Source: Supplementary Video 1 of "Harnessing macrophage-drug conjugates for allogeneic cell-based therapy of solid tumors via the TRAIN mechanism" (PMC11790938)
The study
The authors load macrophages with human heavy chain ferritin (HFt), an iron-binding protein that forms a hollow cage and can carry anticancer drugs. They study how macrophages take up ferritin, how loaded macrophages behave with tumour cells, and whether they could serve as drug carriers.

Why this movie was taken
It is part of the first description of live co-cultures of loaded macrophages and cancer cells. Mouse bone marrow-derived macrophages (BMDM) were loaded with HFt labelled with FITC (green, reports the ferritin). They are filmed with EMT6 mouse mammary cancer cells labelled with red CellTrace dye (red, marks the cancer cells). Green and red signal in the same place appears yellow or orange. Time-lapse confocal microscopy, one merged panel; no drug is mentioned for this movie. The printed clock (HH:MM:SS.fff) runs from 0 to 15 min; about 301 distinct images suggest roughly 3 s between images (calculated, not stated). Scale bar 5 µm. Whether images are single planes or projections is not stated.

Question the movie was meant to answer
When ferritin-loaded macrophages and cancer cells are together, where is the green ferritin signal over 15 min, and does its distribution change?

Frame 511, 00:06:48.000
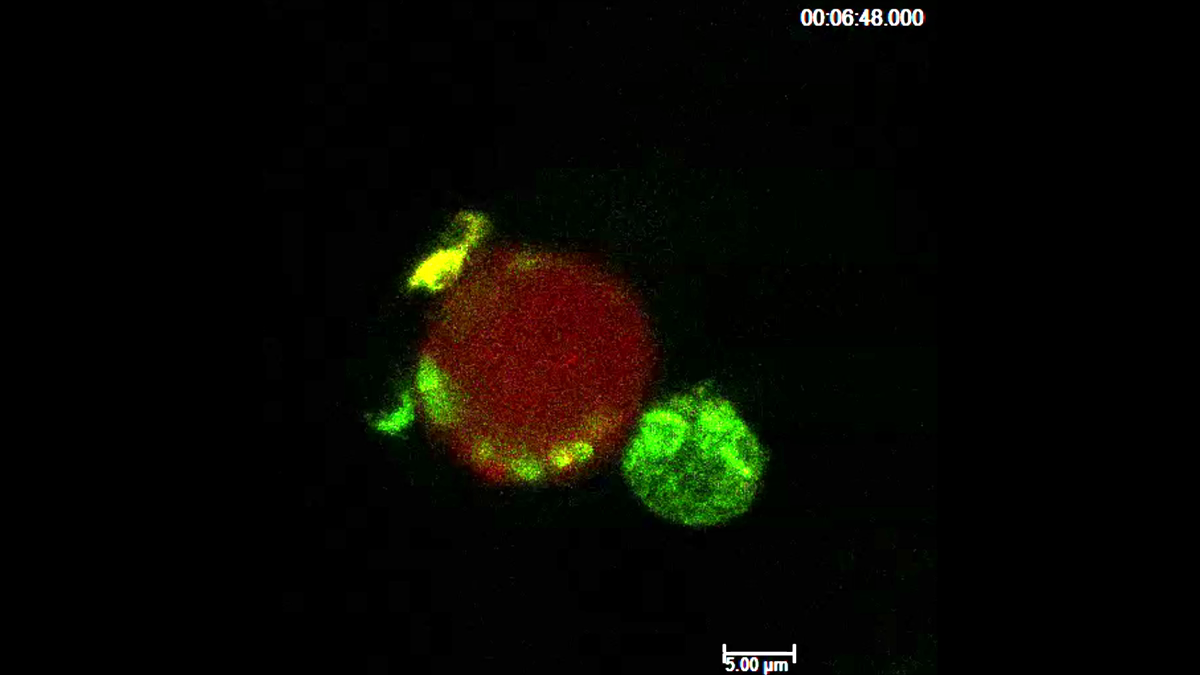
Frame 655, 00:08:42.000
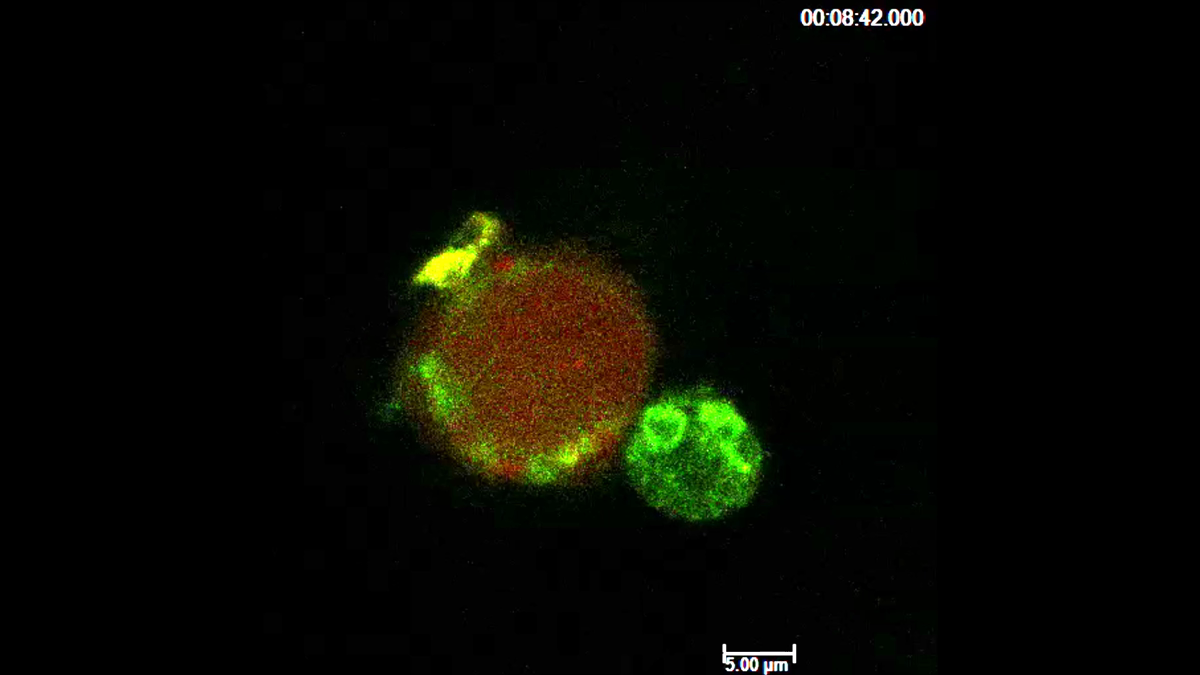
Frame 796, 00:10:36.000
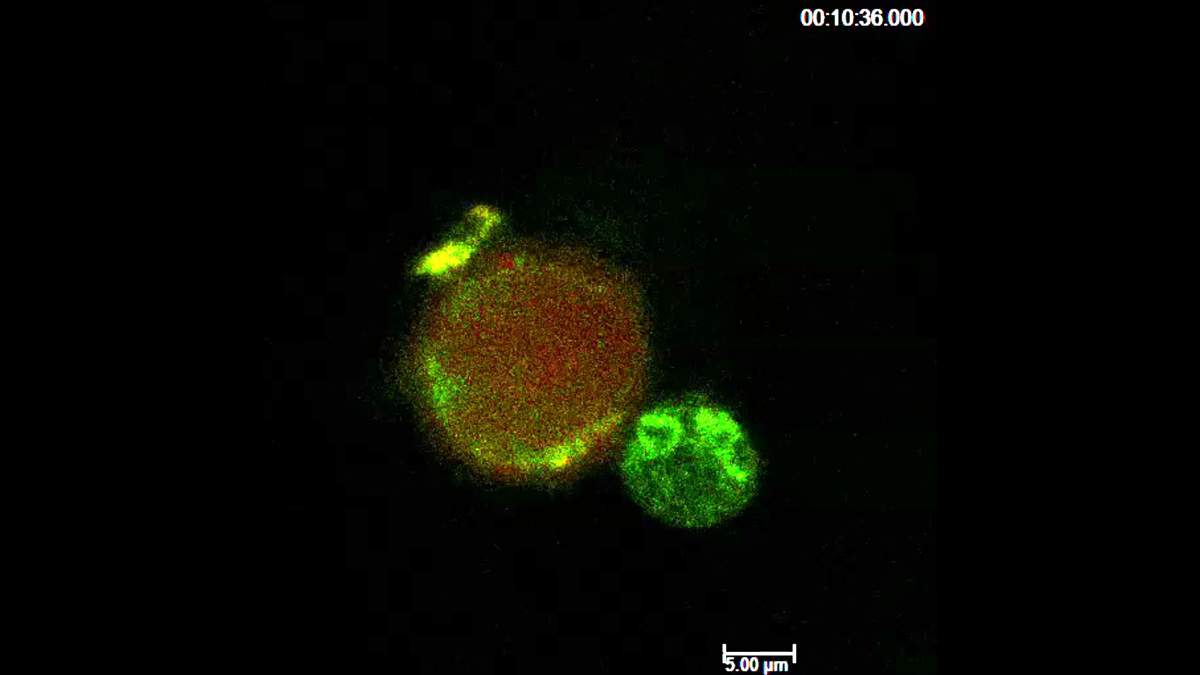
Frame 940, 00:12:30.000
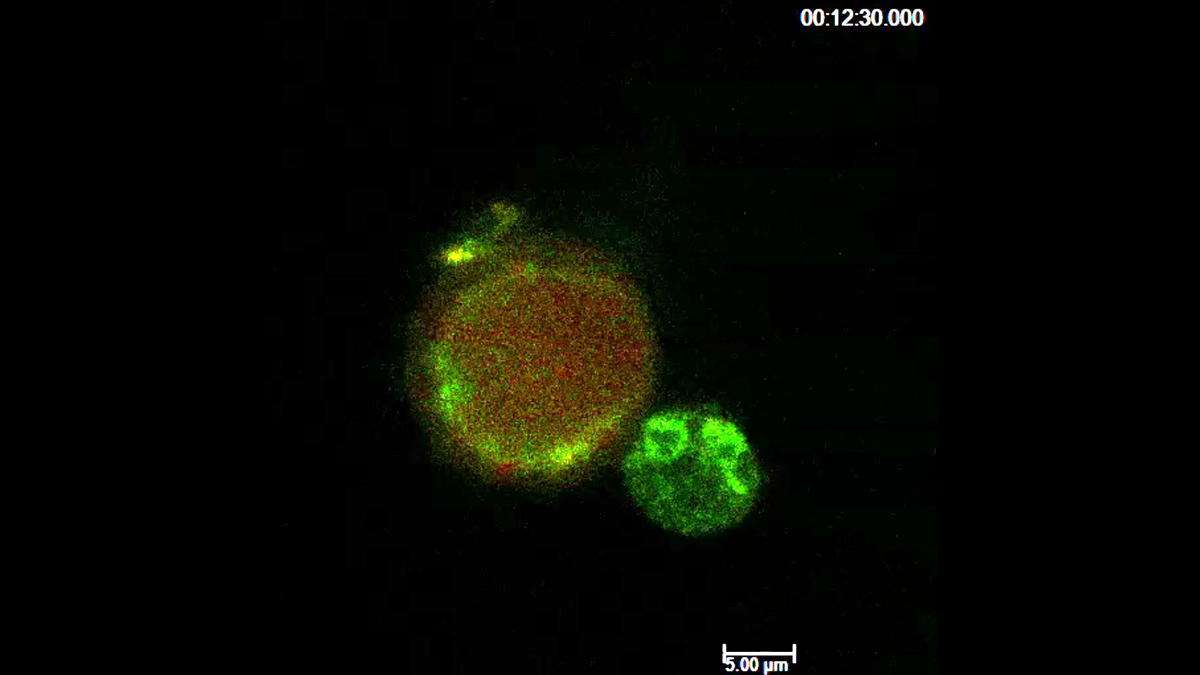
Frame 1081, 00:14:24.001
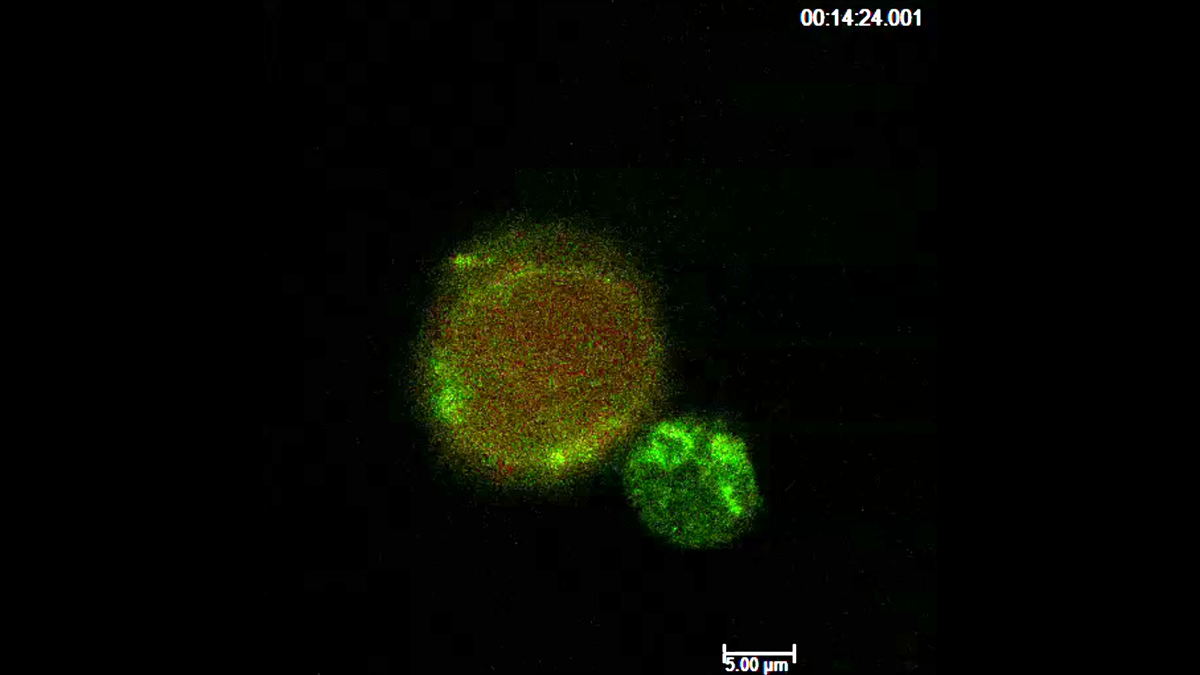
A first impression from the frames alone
Ferritin-channel signal outlines a perinuclear-like ring and also enters the probable nucleus, with the centre lagging the rim. Seen: around 07:42-08:06 the rim and the side near the compartments are already mixed while the centre and far side still look mostly CellTrace. Later a thin ferritin-channel line follows a smooth arc inside the cell margin, with CellTrace-positive material outside it. By the end the centre is also mixed. Established: an intact ferritin cage of about 12 nm is too large for easy passive diffusion through nuclear pores. Inference: material may fill the cytosol or perinuclear membranes first and then reach the nucleus, which favours freed dye, fragments or active import over intact cages. Nuclear ferritin has been described in some cell types.

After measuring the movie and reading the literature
Green label floods one cancer cell in steps
In one filmed cancer cell touching ferritin-loaded macrophages, green label first sits in spots at the edge and then spreads through the cell, roughly doubling in about half a minute at 8 minutes, with the centre rising together with the spot-free edge rather than after it.

Untested first: no DNA dye, z-stack, viability dye or cage-integrity test exists for this movie. Whether the label is nuclear, intact ferritin, or in a healthy cell cannot be told.

The green label in this one EMT6 cell does end up almost everywhere, but not in the order the first reader suggested. At the start its centre has almost no green (0.2 grey levels), while the macrophage and two bright bodies beside it are strong. Spots collect along the lower and left margin, then a haze grows. From 7:54 to 8:15 the centre jumps from 22 to 40 levels, and areas away from spots also roughly double.

The ring is seen: a thin arc 6.4-7.3 um from the centre, inside the red margin, 1.3-1.4 times the interior at the top and about 1.2 times at upper right, without a red counterpart. Elsewhere it is mainly spots. The delay is not a rim-to-centre rule. The centre reaches half its plateau at 483 s and the clean upper-right rim at 489 s; only parts near compartments or bodies lead (408-477 s). In the jump all measured sectors reach half within 481-486 s.

Macrophage green, background and central red barely change, and macrophage area and disc radius do not jump, so gain or focus alone is unlikely. Against a clean release story: no emptying compartment was found, the rim beside the spots stays flat, and the disc edge and outer shell expand just after the step, which fits swelling, damage or movement in depth.

In the other field, 2 of 2 cells fill smoothly, to 29.6 and 4.2, with no abrupt step and no convincing thin ring. So gradual filling repeats; the step is 1 of 3 cells. The weakly filled neighbour argues against CellTrace leaking into green.

I infer release from compartments, with possible FITC brightening, in a cell that may be light-damaged. If the disc is nuclear, filling this fast disfavours intact 12 nm cages.

The paper shows this movie in Fig. 5b, with the late haze and ring unmarked, and describes vesicular transfer. Its 8-24 h images are mostly punctate, and its live holotomography shows one discrete spot for 8 min. The nearest known result is burst endosomal release and nuclear influx of siRNA. This is a new setting for a known kind of event. Its main use is caution: green haze here need not be intact ferritin.

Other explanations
1) Disc is cytoplasm, or centre light comes from above and below: about 40%; compatible with release. For: no DNA dye, no early nuclear outline in CellTrace. Against: compartments stay outside the disc.
2) Focus shift or cell settling: about 10% as sole cause. For: outer shell appears, disc radius grows to 8.2-8.4 um just after the step, macrophage sharpness drifts up. Against: no jump in macrophage area or disc radius at the step; centre doubles with flat red.
3) Phototoxic damage or dying cell as trigger: about 40%, overlapping the best explanation, untested. For: scanning every 3 s, outer shell, flooding; holotomography without it (Supp. Fig. 13a) shows a discrete spot for 8 min. Against: CellTrace is retained; with another cargo, light bleached fluorescein conjugates and did not relocalise AF488 ones.
4) CellTrace photoconversion or leakage into green: about 5%. Against: red-only centre starts at green 0.2; Video 2 neighbour reaches only 4.2 while the other reaches 29.6 (the neighbour has less red, 24 vs 40); no matching red loss. Green-to-red leakage is likely (slope about 0.30).
5) Dye from medium through a leaky membrane: about 5%; background flat and below the cell.
6) Active ferritin import or true nuclear-envelope/ER targeting: about 5%; no marker, weak ring, no centre delay.

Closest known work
Nearest: PMC4482072 (opened at passages): live siRNA imaging; burst endosomal release to cytosol, sometimes followed by fast nuclear influx, with free fluorophore from degradation. Same kind of event; differs in cargo and absence of a macrophage donor. Left as new: one ferritin-channel example in a macrophage-contacted cancer cell, with step timing.
PMC11790938 (opened, source): same movie; reports transfer and vesicles.
PMC5766568 (opened at passages): light-induced endosome-to-cytosol relocalisation for TMR/AF555-PNA, not fluorescein or AF488.
PMC10778040 (opened at passages): nuclear endogenous FTH1 in breast cancers; cites CXCL12-induced nuclear translocation.
PMC9437005 (opened at passages): size barrier to passive nuclear entry.
PMC5548799 and PMC5460861 (search abstracts only): H-ferritin olaparib delivery; dye signal need not mean intact protein.

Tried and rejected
Red-threshold centroid drifted with the fragment; replaced by circle fit on free edges. Whole-movie logistic fits gave apparent regional lags of 450-496 s; frame-level traces show early sides plus one common step. Some narrow fits failed (top mid, macrophage, bottom rim) and were not used. Donor loss at the step: macrophage and upper-left body flat; left body falls mostly after about 486 s, after onset. Gain jump, background, repeated frames and CellTrace leakage checked and rejected. Step search in other movies: negative for Video 2. First focus test ran out of memory, rerun in a check. Cell tracking in Video 3 is unreliable for its top cell.

